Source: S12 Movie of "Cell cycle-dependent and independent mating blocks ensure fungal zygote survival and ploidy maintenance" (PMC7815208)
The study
When starved of nitrogen, haploid fission yeast cells of opposite mating type (gametes) arrest in G1, grow toward each other and fuse in pairs to form diploid zygotes, which normally go on to meiosis and sporulation. The authors use long-term imaging and flow cytometry of mutants to ask how zygotes control further mating and the cell cycle.

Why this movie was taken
It is part of the tests of whether cell cycle progression matters for what zygotes do. The cells lack five nonessential cyclins that contribute to the G1-S transition (cig1Δ puc1Δ crs1Δ rem1Δ cig2Δ, called cycΔ5); their zygotic signalling genes mei3, pat1 and mei2 are intact. Nitrogen-starved cells are on an agarose pad without nitrogen. Single panel, DIC (transmitted light), no fluorescent marker. The yellow outline is added by the authors to mark cells to follow. The printed clock runs from 00:00 to 24:00 h:min over 145 frames (about 10 min per frame). Scale bar 5 µm.

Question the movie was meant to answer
How do cells lacking these cyclins behave during mating and after partners fuse?

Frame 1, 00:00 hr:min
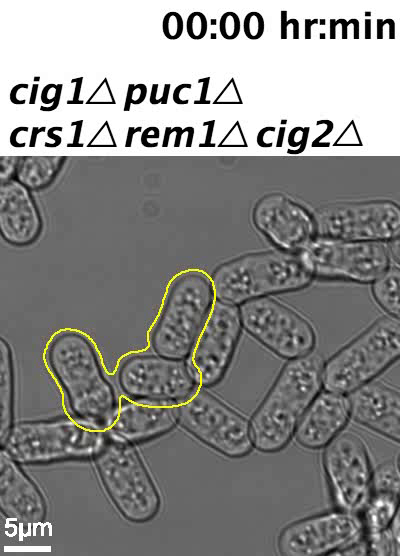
These are haploid fission yeast gametes deprived of nitrogen. In this species, starvation switches on the mating programme through the transcription factor Ste11 and arrests cells in G1. P and M cells then exchange pheromones, and Cdc42 patches direct growth toward a partner. At the contact site, an actin focus delivers the enzymes that open the two walls so the cells can fuse. In the zygote, factors from both parents jointly induce Mei3, which inhibits the kinase Pat1 and frees Mei2. This normally commits the zygote to meiosis and sporulation, and also stops it from mating again.

This strain keeps that switch but lacks five cyclins that help Cdk1 drive G1-S; the essential cyclin Cdc13 remains. The experiment can therefore ask whether a zygote's behaviour toward other gametes depends on cell cycle progression or on Mei3-Pat1-Mei2 signalling itself.

The population looks unmated so far. The cells are mostly short, round-ended rods with granular cytoplasm, as expected after starvation divisions. Many meet a neighbour at a short contact, and one gamete beside a refractile, probably dead cell already tapers to a point against its neighbour, probably a mating projection. I see no fused pairs or spores. The three outlined cells are still separate, each with its own complete boundary. Two of them touch and the third lies close by, so there are more potential partners than one pairing needs. DIC reveals neither mating type nor DNA content.

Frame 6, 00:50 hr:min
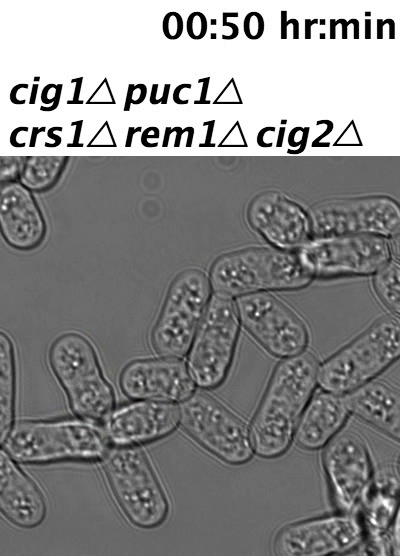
The gametes are still unfused, but several are probably already engaged at the contacts they had from the start. The neighbouring pairs keep short, flat contact walls, and the tapered gamete beside the refractile cell holds its point against the same neighbour. Both fit partners that have chosen each other and are focusing Cdc42 and secretion at the contact, although DIC cannot show either. No contact wall has opened in these 50 minutes.

All three followed cells keep complete, separate boundaries, and none extends a tip measurably, so the small shifts between touching cells look like settling. The followed cell that lies apart from the other two has a slight waist above a wider end, but it had this shape at the start and has not grown further, so I would not call it a new mating projection.

The cells look alive: their refractile granules, probably lipid droplets and other storage or vacuolar bodies, rearrange from frame to frame inside stable outlines. No septum forms in the followed cells either, which fits starved cells that have stopped proliferating. It is too early to say whether losing the five cyclins slows mating.

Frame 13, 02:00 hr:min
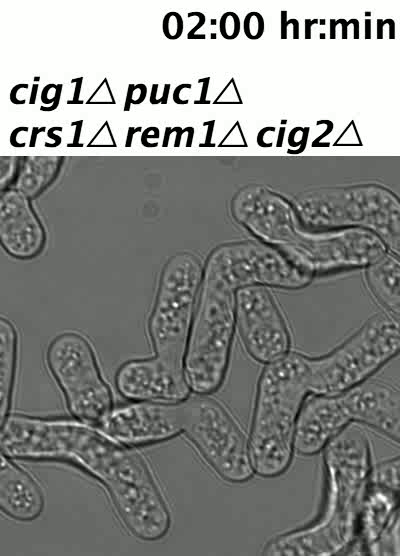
The gametes are now fusing, so losing the five G1-S cyclins does not block pairing, wall digestion or cell merger. At least seven neighbouring pairs become zygotes one after another. In the earliest the contact wall has gone by about 01:00-01:10, and the tapered gamete joins its neighbour by about 01:40. Once the walls are breached, probably by glucanases delivered at the actin focus, each neck widens within tens of minutes to nearly full cell width. The partners become one bent cell with granules spread through the former junction.

The two touching followed cells are not late: their shared wall fades at 01:10-01:20 and an open neck joins them by 01:30, leaving one cell as a short side arm on an upright partner. The waisted cell beside them stays separate. A low zigzag pair beneath them and a waisted pair lying apart are slower, and at 02:00 their junctions are only just opening.

Mei3 should now be rising in these zygotes, though DIC cannot show it. Some unfused gametes still touch zygotes, including one lying between two of them, so re-mating can be tested here.

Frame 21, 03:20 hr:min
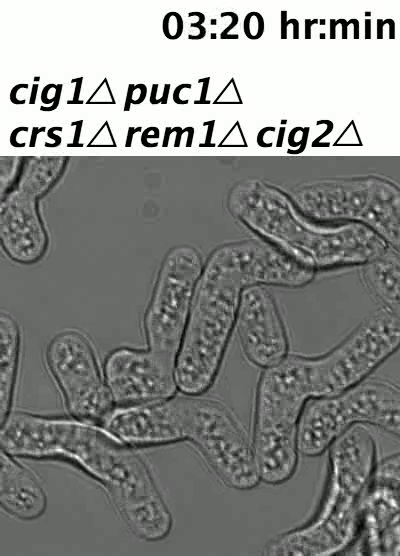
The gametes that fused are now consolidating as single zygotes, yet at least one is still growing in one arm. In the low zigzag zygote the last trace of the contact wall has gone, and granules now spread across the junction, so cytoplasm is continuous from one partner to the other. The waisted zygote lying apart opens its neck by about 02:20.

The upright zygote made by the two followed cells behaves differently. Its side arm reaches a little further, from about 4.3 µm at 02:00 to 4.6 µm at 02:40, and meets the unfused waisted gamete by 02:40-03:00, although part of the approach is the whole cluster shifting. The arm then flattens against that gamete and broadens, from about 4.5 to nearly 6 µm across by 03:20, with a blunt corner. This local growth suggests new wall being laid down under polarised secretion, and could be the start of a re-mating attempt. General expansion of the new zygote, or simple crowding, could also explain it, and no wall opens between the two.

Contact alone is not enough: the small gamete wedged between two other zygotes keeps its complete boundary. No zygote shows spores yet, and DIC cannot tell whether S phase has begun.

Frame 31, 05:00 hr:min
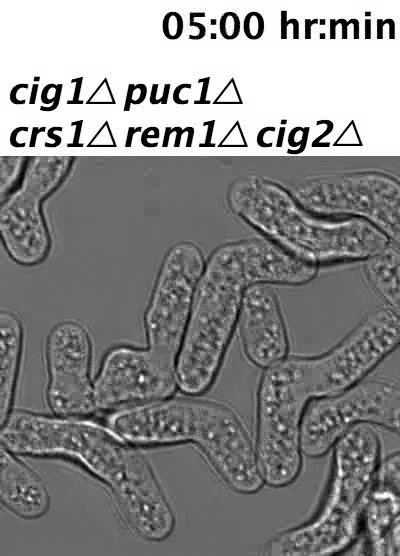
The young zygote made by the two followed cells is probably still growing toward the third. Its side arm, blunt-cornered at 03:20, slants out over 100 minutes into a narrower tip pressed against the waisted gamete's broad lower end. That gamete pivots upright, its lower end moving away from the zygote, mostly by about 04:10, and the arm follows rather than losing contact. Focused extension like this favours Cdc42-directed secretion, as in a mating projection, over general swelling, so it strengthens the re-mating reading. The arm may also be pushing the gamete, and some of the change is simply rotation.

A boundary still seems to separate the two, so they are in contact, not fused. If this is mating growth, pheromone response is probably persisting despite intact Mei3-Pat1-Mei2 genes.

The other zygotes hold their shape without spores, and the wedged gamete stays separate, so this growth is local, not shared by every zygote touching a gamete.

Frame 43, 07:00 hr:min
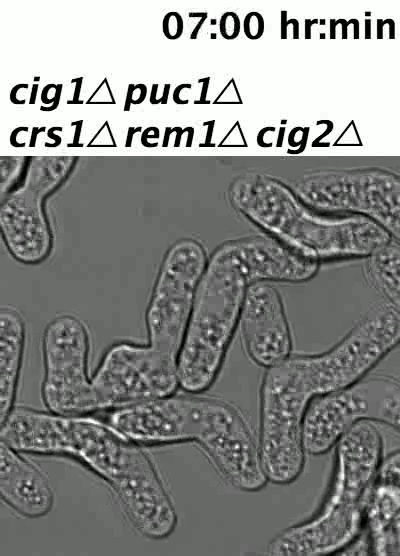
The zygote made by the two followed cells has re-mated: it has fused with the third gamete, bringing three parental cells into one. The boundary at its arm tip is fading by about 05:20-05:40. By 06:00 granular cytoplasm runs through a widening neck into the waisted gamete, and the joint outline then stays stable. This supports reading the arm as a mating projection, since crowding alone would not open two walls.

The zygote therefore kept its polarity, secretion and wall-digestion machinery active about four hours after its first fusion. Carrying both P and M genomes, it could in principle court either type. Intact Mei3-Pat1-Mei2 genes did not prevent this, so G1-S progression probably contributes to the mating block, although delayed signalling could also explain it. DIC cannot show whether the third nucleus fuses.

The wedged gamete remains separate. In several zygotes granules shift around smooth zones, perhaps nuclei or vacuoles; one lies where the first two parents of the three-parent cell joined, another at the elbow of the zygote beneath it. No spores are visible.

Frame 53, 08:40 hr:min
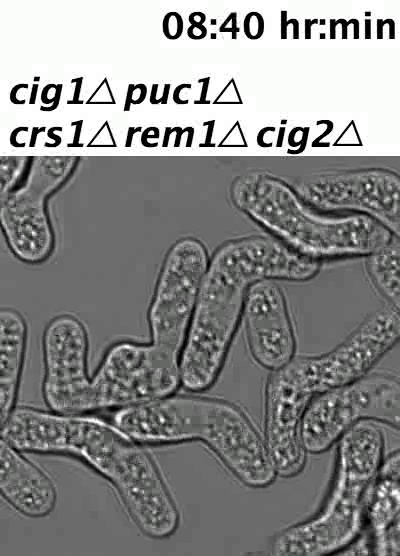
One zygote, the bent one whose shoulder touches the wedged gamete, has probably lost turgor and may be dying. Its outline is full until about 07:30. By 07:50 both arms have narrowed and its granules look coarse and sharply contrasted, and it stays shrunken with an uneven outline to 08:40. Such an abrupt collapse fits water and solutes leaking through a failed membrane or wall, not the slow remodelling of meiosis. Its neighbours keep their volume, so a general osmotic change in the pad is unlikely. Mistimed wall digestion at a contact could have caused the leak, but I see no breach, and starvation or another stress could also explain it.

The three-parent zygote stays intact, with no new arm or opening, so absorbing a third cell has not visibly harmed it. The wedged gamete remains whole, its granules at both ends around a smoother middle, probably the nuclear region. No zygote yet shows spores, although DIC cannot say whether DNA replication or early meiosis has begun.

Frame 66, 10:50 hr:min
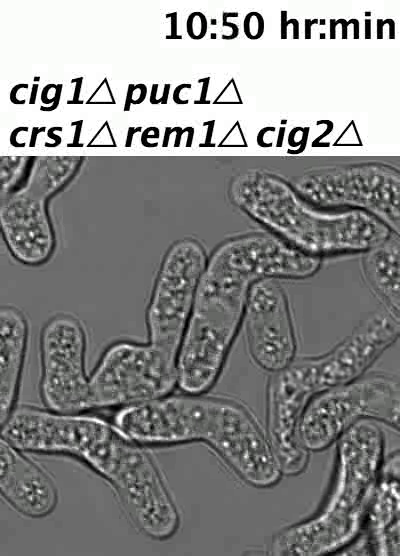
The zygotes have entered a quiet phase: over these 130 minutes no cell grows an arm, opens a contact wall or forms a spore. The three-parent zygote keeps its outline, so its polarised growth has stopped after the second fusion, whether because signalling has finally shut mating down or because no partner is in reach.

Inside, the cells remain active. In the bent zygote beside it, granules gather toward the two ends and leave a smooth zone partway along the lower arm that persists from frame to frame, probably the nuclear region or a large vacuole. It gives no sign of dividing into four, so meiosis cannot be read from it. Wild-type zygotes often sporulate within roughly this time, so a delay is possible but not established.

The wedged gamete stays whole and makes no projection despite long zygote contact, so re-mating is not automatic here. The shrunken zygote has not refilled, and its lower arm looks more pinched, supporting lasting damage rather than a passing osmotic dip.

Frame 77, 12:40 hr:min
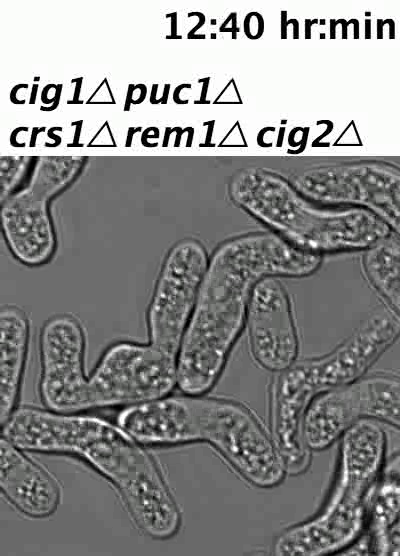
The zygotes are still holding their form while their interiors reorganise: no arm grows, no wall opens and no spores form in these 110 minutes. The clearest change is in the three-parent zygote. The smooth zone that had sat where its first two parents joined fills with granules from about 11:10, while a smooth patch appears further along the cell body toward the second junction. By about 12:40 the first junction is clear again. One mobile nucleus pushing granules aside would explain both, but two separate clearings, or cytoplasmic flow, cannot be excluded.

In the bent zygote beside it, the smooth zone of the lower arm also fills with granules by about 11:30-11:40, so it too is transient, or moves. Nuclear horsetail movement in meiotic prophase could shift such a zone, but 10-minute sampling cannot identify it.

The bent zygote beneath keeps the granule-poor elbow it has had for hours, near where its parents joined, and the few granules crossing it thin out after about 11:10. This may be a nucleus excluding lipid droplets, though a large vacuole would look similar.

The three-parent zygote seeks no other partner, and the wedged gamete stays unfused. About ten hours or more after the first fusions, the missing spores make delayed or blocked meiosis more likely.

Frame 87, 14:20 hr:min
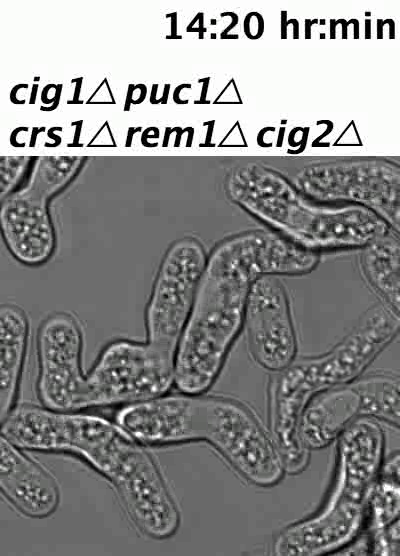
The zygotes remain arrested in shape, with no new fusion or spore in these 100 minutes, but some are separating their cytoplasm into granular and clear regions. The clearest case is the zygote beside the shrunken one: from about 13:50 a large, smooth oval with a distinct edge takes shape in its arm, and it persists to 14:20. A swollen vacuole seems most likely, since autophagy and vacuole fusion are common in starved yeast. An enlarged nucleus could look alike, and one oval without a refractile wall is not a spore.

The zygote beneath the three-parent cell keeps its clear elbow, now more sharply bounded, which supports a lasting organelle there. In the zygote beside the three-parent cell, a smooth zone returns by about 14:00, so its contents are still mobile and it is alive.

The three-parent zygote makes no new projection, and the wedged gamete stays unfused. Continued absence of spores strengthens the case for delayed or blocked meiosis, but DIC cannot say at which stage.

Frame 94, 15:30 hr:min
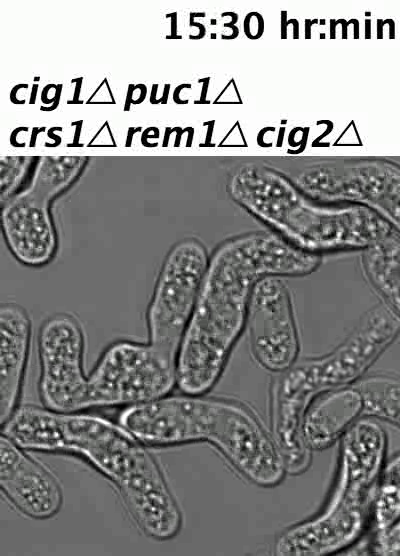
The zygotes remain unsporulated and stop short of any new mating, while their cytoplasm keeps rearranging. In the zygote beneath the three-parent cell, the clear elbow loses its sharp edges by about 14:30, and granules then scatter through it until little of a bounded zone is left at 15:30. I was too confident that it was a lasting organelle: a nucleus may have moved or slipped out of focus, or the granules had simply cleared for a while.

The oval in the zygote beside the shrunken one behaves differently. It persists and gains a crisper, fuller outline, with granules pushed to the arm tip, which favours an enlarging vacuole, probably from autophagy and vacuole fusion. It remains a single body, without the group of refractile walls expected of an ascus.

The three-parent zygote stays intact. Its smooth region lies where its first two parents joined, at the base of the upright arm, and is possibly a nucleus. The second-fusion neck is instead packed with granules, as continuous cytoplasm should be. The wedged gamete is still unfused. About 14 hours after the first fusions, meiosis looks severely delayed or blocked.

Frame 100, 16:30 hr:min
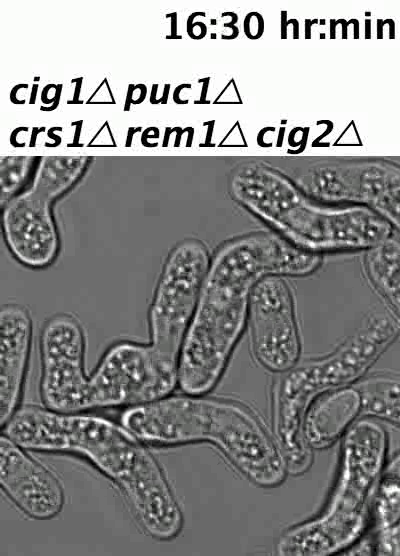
The zygotes remain in their post-mating standstill: in this hour no arm grows, no contact wall opens and no ascus forms, while organelles keep moving inside living cells. The three-parent zygote still has a smooth, granule-poor region where its first two parents joined, with granules on both sides. This could be a nucleus or a vacuole. Its second-fusion neck is filled with granules and no septum is rebuilt across it, so all three parental compartments stay connected.

In the zygote whose blunt end lies just under the three-parent cell's body, granules thin out from that arm, and a bright rim at the tip becomes a hooked crescent by about 16:20-16:30. Local wall thickening or a vacuole pressed against the tip might explain it; one crescent is neither a spore nor a projection.

The smooth oval beside the shrunken zygote persists as a single body, still favouring a vacuole. The wedged gamete stays whole, so mating competence has probably faded, although its missing fluorescence readout leaves pheromone signalling untested.

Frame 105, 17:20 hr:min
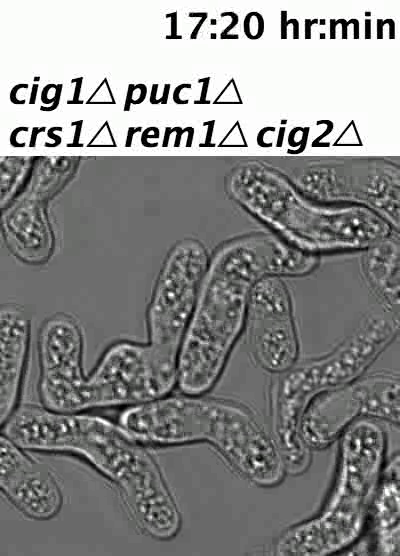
A second zygote has probably lost turgor: the waisted one lying apart from the three-parent cell. It is plump until about 16:50, then at 17:00 its lower arm looks distorted, with coarse contents. By 17:20 its cytoplasm has pulled 1.5-2 µm back from the lower tip and away from the sides, while the wall keeps almost the same outline. An abrupt retreat inside a standing wall suggests a failing membrane and loss of water more than digestion of the wall. Neighbouring cells keep their volume, again arguing against a general osmotic shift. Late death after prolonged starvation is possible, but I see no breach and cannot link it to re-mating.

The three-parent zygote keeps its shape and the smooth zone at its first-fusion neck, so its mating growth has not resumed. In the zygote beneath it, the hooked crescent fades to a plain rim as granules return to the tip, so mobile contents fit better than the wall thickening I suggested. The oval beside the shrunken zygote loses its crisp inner border by 17:20, through vacuole remodelling or a focus shift. The wedged gamete remains unfused, and no spores are visible.

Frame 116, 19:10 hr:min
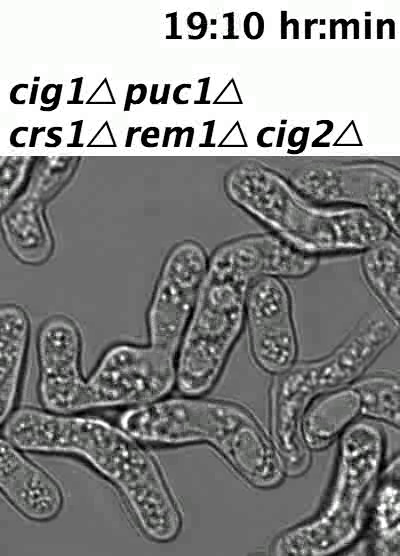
Some zygotes are probably starting to form spores, about 16.5 to 18 hours after the first fusions. In the bent zygote beside the three-parent cell, a rounded body with a rim appears mid-arm by about 17:30-17:40. Another near the elbow starts as a small ring by 18:00 and widens. By 19:10 a third outline lies at the lower end, with granules packed between the bodies. In the zygote beneath the three-parent cell, one oval emerges in the lower arm from about 18:00 and sharpens. Several bodies growing in definition fit forespore membranes enclosing nuclei and beginning spore walls, so meiosis would be late rather than blocked in the first of these cells. Vacuoles remain possible until rims thicken, and I cannot count four.

The oval beside the shrunken zygote now has a complete, crisp border, so my vacuole reading is less secure: it may be an abnormally large spore.

The three-parent zygote shows no such bodies and keeps its granules, the smooth zone at its first-fusion neck and its outline. The wedged gamete also stays unfused, so development now differs between cells, without any new mating.

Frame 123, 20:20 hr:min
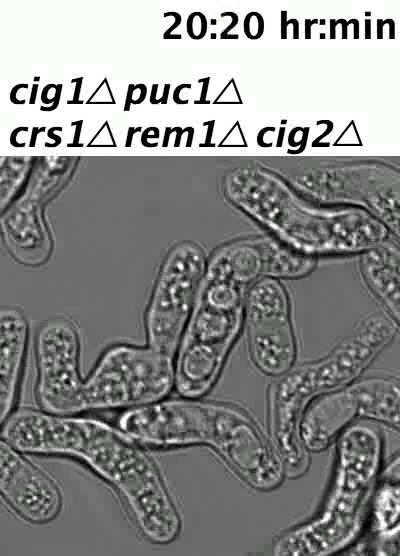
The bent zygote beside the three-parent cell is now very probably completing sporulation. Four rounded bodies line up from its elbow to its lower end. The lowest gains a clear rim by about 19:40, and by 20:20 the elbow body and the upper mid-arm body are also sharply bounded, while the third is less regular. Persistent, sharpening rims around four bodies fit forespore membranes now laying down spore wall, about 19 hours after fusion. Four bodies suggest two meiotic divisions, perhaps driven by Cdc13. In published crosses lacking these same five cyclins, however, 67% of asci were empty or held one spore and only 7% held three or four, and premeiotic S phase was blocked in most induced diploids (PMC4411289). This cell would therefore be in the minority, and DIC cannot show whether its DNA was copied or shared evenly.

The oval beside the shrunken zygote loses part of its border from about 19:40 and granules appear around one end. The body in the zygote beneath keeps its outline and place. A vacuole or a single abnormal spore would fit either, and in this strain the second is not far-fetched.

The three-parent zygote stays granular, without spores or new projections, and the wedged gamete remains unfused. Meiosis is late and uneven between cells.

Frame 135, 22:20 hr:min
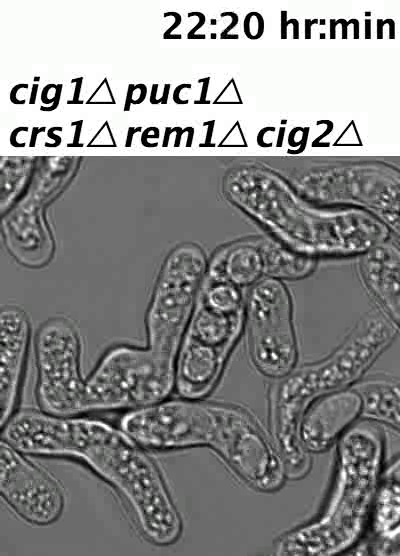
The sporulating zygote beside the three-parent cell is maturing its four spores. All four bodies hold their places, and the elbow spore gains a crisp, continuous rim by about 21:40. The irregular third body is rounder by about 21:20, as expected if spore wall is being laid down around each product. The ascus wall remains closed, so no spores are released. This makes completed nuclear division and packaging more likely, but whether each spore holds a balanced genome remains unseen.

Two other zygotes still hold only single large ovals. The one beside the shrunken zygote regains a complete border by about 22:00, after fading in part. The one in the zygote beneath stays outlined in the same place throughout. Lasting, single, smooth-centred bodies could be large vacuoles of starved cells, or the one-spore asci that are common when these five cyclins are missing (PMC4411289); a spore-wall or vacuole marker would be needed to decide.

The three-parent zygote shifts granules around the smooth zone at its first-fusion neck but forms no spores or projection. The wedged gamete stays unfused, so mating activity has not visibly resumed.

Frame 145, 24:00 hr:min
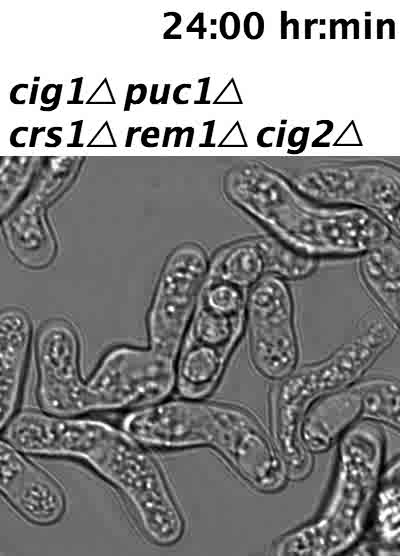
The ascus beside the three-parent cell is in its final maturation phase. Its four spores keep their places and rounded rims while the surrounding ascus wall stays closed, so I still read them as probable meiotic products made without the five cyclins. This also suggests that Mei3-Pat1-Mei2 signalling can work in this strain, although sporulation is late.

The three-parent zygote ends at 24:00 intact and unsporulated, its granules still moving. It may be delayed, like most of its neighbours, or a third parental genome may hinder its meiosis. Its re-mating shows that the block can fail here, but it is one case without a wild-type control in view. Most zygotes did not visibly re-mate, as expected if Mei2 still restrains mating when the cell cycle is slowed, although lack of a suitable partner nearby would look the same.

The wedged gamete stays unfused. In the large bent zygote above it, granules clear from the elbow again from about 23:30, perhaps around a nucleus or vacuole. The oval beside the shrunken zygote softens part of its border again, which does not separate a vacuole from one abnormal spore.

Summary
Nitrogen-starved fission yeast arrest in G1, court by pheromone, grow toward partners and digest the walls between them. Cooperation of both parental genomes in the zygote induces Mei3, which inhibits Pat1 and frees Mei2, normally starting meiosis and ending mating. Here gametes lacking five G1-S cyclins fused from about 01:00, most visible zygotes had formed by 02:00 and the last by about 02:20. The two touching followed cells joined at 01:20-01:30. Their zygote stayed polarised: its side arm lengthened from about 02:00, met the third gamete by 02:40-03:00, broadened and reached further along it, and fused with it at about 05:20-06:00, four hours after the first fusion. That three-parent zygote then stopped growing and remained intact but unsporulated to 24:00, with a smooth, perhaps nuclear zone mostly at its first-fusion neck. Most other zygotes held their shape while granules rearranged. Two probably lost turgor, at about 07:30-07:50 and 16:50-17:20. In the zygote beside the three-parent cell, rounded bodies appeared from about 17:30 and became four rimmed, spore-like bodies. Two others formed single large ovals. The gamete wedged between zygotes never fused.

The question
Cells lacking these cyclins pair and fuse, so G1-S progression driven by them is not needed for mating itself. After fusion, at least one zygote mated again although mei3, pat1 and mei2 are intact: the three cells are separate at 00:00, the zygote's arm presses on the gamete at 05:00, and one continuous three-parent cell is seen by 06:00 and still at 24:00. This supports a contribution of cell cycle progression to the mating block. Companion movies of the study agree: mei2Δ zygotes that stay in G1 send out mating projections, whereas those that enter S phase largely do not. They also show that Mei2 restrains zygotes lacking these cyclins, which would explain why most zygotes here did not visibly re-mate. This movie alone does not prove it, because it has no wild-type control, event frequency, DNA measurement or reporter of Mei3-Mei2 activity.

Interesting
First, four spore-like bodies appear only 16.5-18 hours after fusion, and in just one clear zygote; wild-type zygotes in a companion movie reach four nuclei or spores in about 7-10 hours. In published crosses of this mutant most asci are empty or hold one spore and only 7% hold three or four (PMC4411289), so this cell is probably a rare escape, perhaps driven by Cdc13, and the single ovals may be one-spore asci or vacuoles. I am fairly sure of the four spores, less of the ovals. Labelled histone, a replication marker and a forespore membrane marker would test this.

Second, two zygotes collapse abruptly while their neighbours stay full; in the later one the cytoplasm shrinks inside an almost unchanged wall. Companion movies show zygotes lysing during aberrant fusion attempts, so persistent fusion machinery could be the cause, but starvation death is equally possible. A cell-death dye with labelled actin focus, and blocking pheromone signalling after fusion, could separate these.

Third, the three-parent zygote stops mating growth and makes no spores. A third genome could disturb karyogamy or meiosis, or partners may simply be lacking; most two-parent zygotes here made no clear spores either. This is speculative, from one cell; nuclear and mating-type markers across many such zygotes would test it.

